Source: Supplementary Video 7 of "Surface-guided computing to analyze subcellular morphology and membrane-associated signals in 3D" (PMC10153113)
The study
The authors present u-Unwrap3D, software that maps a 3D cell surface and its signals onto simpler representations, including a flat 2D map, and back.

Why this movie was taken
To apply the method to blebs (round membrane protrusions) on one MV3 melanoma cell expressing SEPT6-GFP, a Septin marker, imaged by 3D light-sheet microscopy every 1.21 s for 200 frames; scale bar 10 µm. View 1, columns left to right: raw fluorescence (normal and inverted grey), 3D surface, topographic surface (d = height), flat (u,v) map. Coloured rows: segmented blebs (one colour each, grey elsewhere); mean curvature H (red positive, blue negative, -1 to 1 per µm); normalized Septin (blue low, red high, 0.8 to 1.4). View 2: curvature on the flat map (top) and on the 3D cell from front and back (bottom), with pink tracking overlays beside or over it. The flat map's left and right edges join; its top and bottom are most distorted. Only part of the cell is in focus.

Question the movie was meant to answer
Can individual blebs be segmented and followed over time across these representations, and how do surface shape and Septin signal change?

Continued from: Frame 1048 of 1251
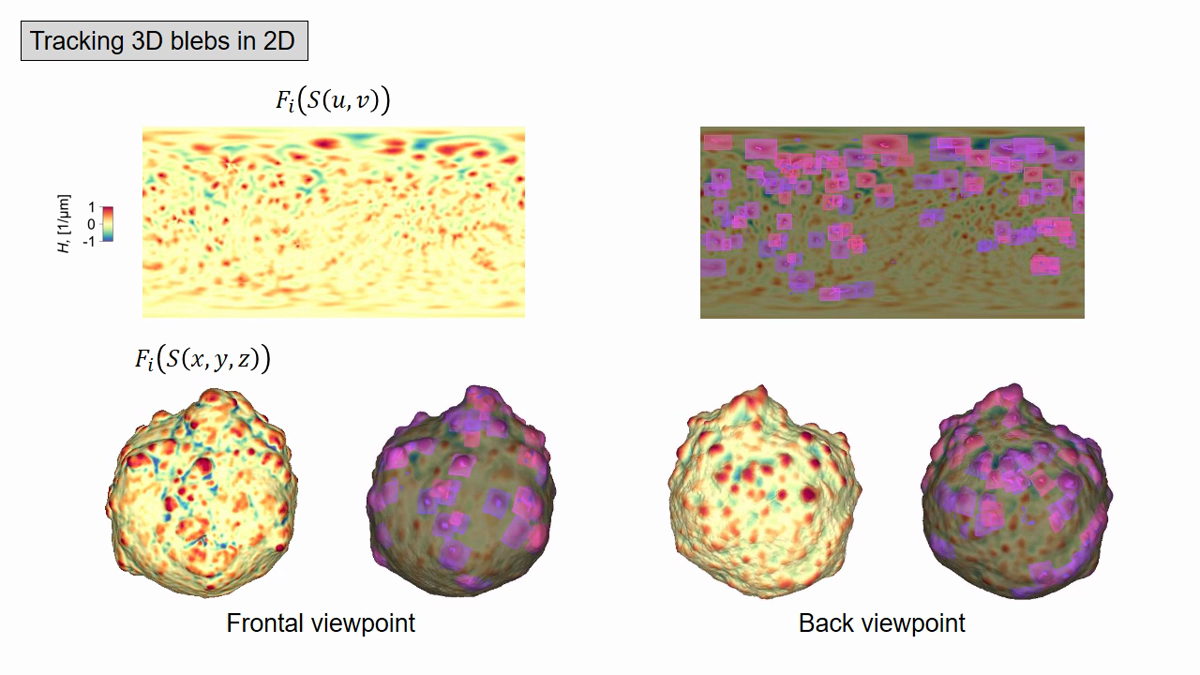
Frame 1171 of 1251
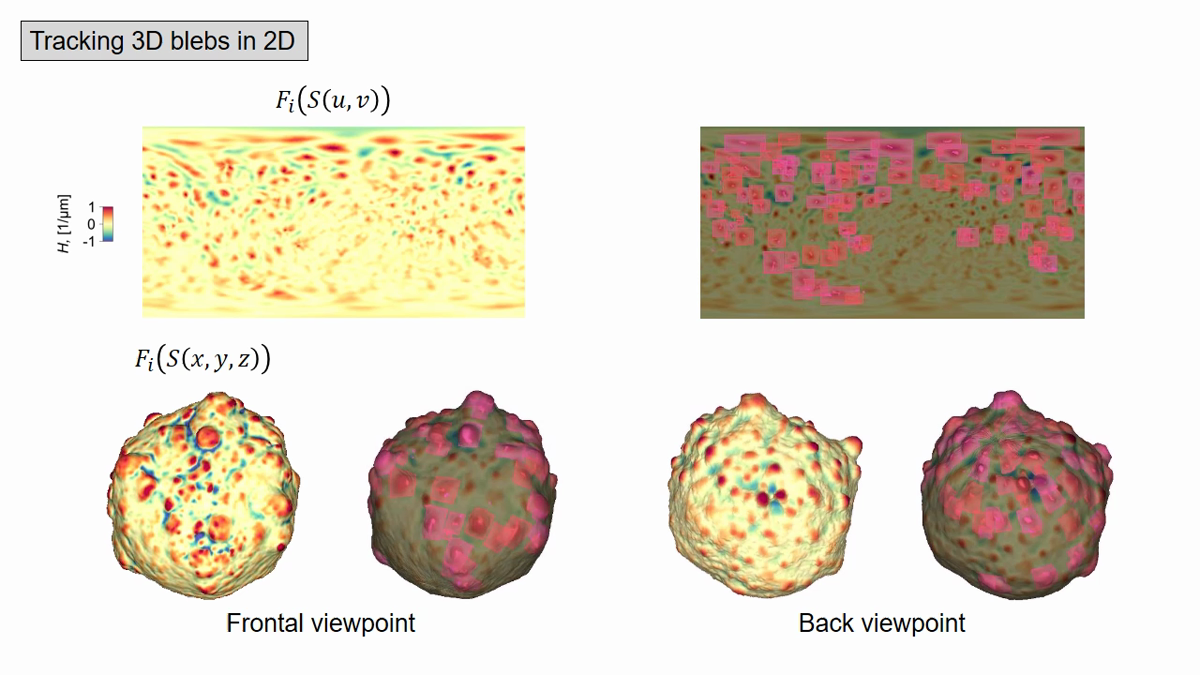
Between 193 and 239 s of the recording the cell keeps inflating new blebs in its established territory and blebs twice on the lower front. Bulges and folds there peak near 210 s, flatten by about 222 s, then rise again as several round domes by about 234 s, some of which remain at the end. On one shoulder a bleb swells by about 217 s, subsides, and a prominent round one stands at the same place at 239 s. On the front, a large rimmed dome swells and flattens on the flank within about 10 s, and another rises just below the pole, where similar domes stood earlier. These look like local detachments at reused sites, with the rim marking where membrane stays attached to cortex, though neither cortex nor pressure is imaged. The polar point broadens, becomes lobed, then condenses into a steady knob.

On the upper back, a large dome inflates near 219 s and is gone by about 230 s. The mid-back's paired domes, strong from about 217 to 229 s, give way to a tight pair close by, again favouring fragile sites reused by neighbours.

Several tracked paths lengthen midway, most clearly on the lower front where bulges break up and re-form. The map as a whole does not shift, so tracks may be hopping between neighbouring bulges. Surface and tracks then freeze at 239 s, so the final stillness is not the cell becoming quiet.

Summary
This MV3 melanoma cell renews individual blebs within seconds to tens of seconds while keeping its blebbing territory, the upper crown and part of the back, in place for 239 s. In blebbing cells generally, pressure inflates membrane freed from the cortex, and reassembled actomyosin retracts it; neither pressure, actin nor myosin is imaged here. A lower-flank bulge swelled for 5 s and had mostly retracted by 20 s, while a polar knob rose about 3 µm by 60 s. By 139 s the crown held separate, rounded domes. A lobe beside the knob swelled to a maximum near 148 s, and the pole narrowed by 210 s. The smoother lower front bulged by 210 s, flattened by about 222 s and bulged again near 234 s.

SEPT6-GFP stayed enriched across the crown as a network around paler domes, while bright patches came and went over tens of seconds. The curvature view replays the same 239 s from both sides, then freezes; it shows blebs rising and subsiding nearly in place and sites being reused on the back and below the pole.

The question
Partly. Blebs are segmented on the 3D, topographic and flat surfaces from 0 to 239 s (frames 1, 295), and boxes follow them on the flat map and both cell faces (frames 607–1171). Some sites persist, but tracked area changes independently of the number of curved spots and neighbouring blebs may be linked, so the accuracy of single-bleb identity is not shown. Bleb domes curve outward, often ringed by inward curvature, and both signs appear and vanish as blebs turn over. In the crown, normalized Septin is lower on segmented domes (about 1.09) than just around them (about 1.12) in nearly every frame. View 2 omits Septin, but view 1 resolves the timing: averaged over 70 sharp blebs in the crown and near the map's upper edge, Septin falls from about 1.15 to 1.05 as curvature peaks and recovers within about 15 s. Limited focus, distortion at the map's edges and a fall of about a quarter in raw fluorescence, probably bleaching, weaken regional comparisons.

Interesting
1. The low front bulged twice, near 212 and 234 s, without visible Septin recruitment, and 12 sharp lower-surface domes showed neither gain nor dip on average. Recruitment may need repeated blebbing or a local cofactor, not curvature alone. Low confidence, because focus may hide signal. Test: image that face in focus with a membrane marker, and induce blebs there by local cortex ablation.

2. Septin dips transiently on crown blebs as they expand (for example on the upper back near 219–230 s). This could be dilution of an existing coat, delayed assembly on new membrane, or sampling of a small curved dome. High confidence in the change, low in the cause. Test: divide SEPT6-GFP by a membrane marker, photobleach it, and image actin and myosin alongside.

3. Domes recurred at nearly the same spot on the back, sometimes next door (frames 799, 901, 1015). Across the crown, the curvature pattern correlates 0.54 with itself after 10 s, 0.39 after 40 s and 0.25 after about 140 s, against about zero when the map is rotated. Blebs turn over quickly but positions are not random, so membrane-cortex attachment may stay weak after retraction; lasting surface relief could also contribute. Moderate to high confidence in recurrence, low in mechanism. Test: image ezrin and actin at recurrent sites, then strengthen attachment with active ezrin or perturb septins.

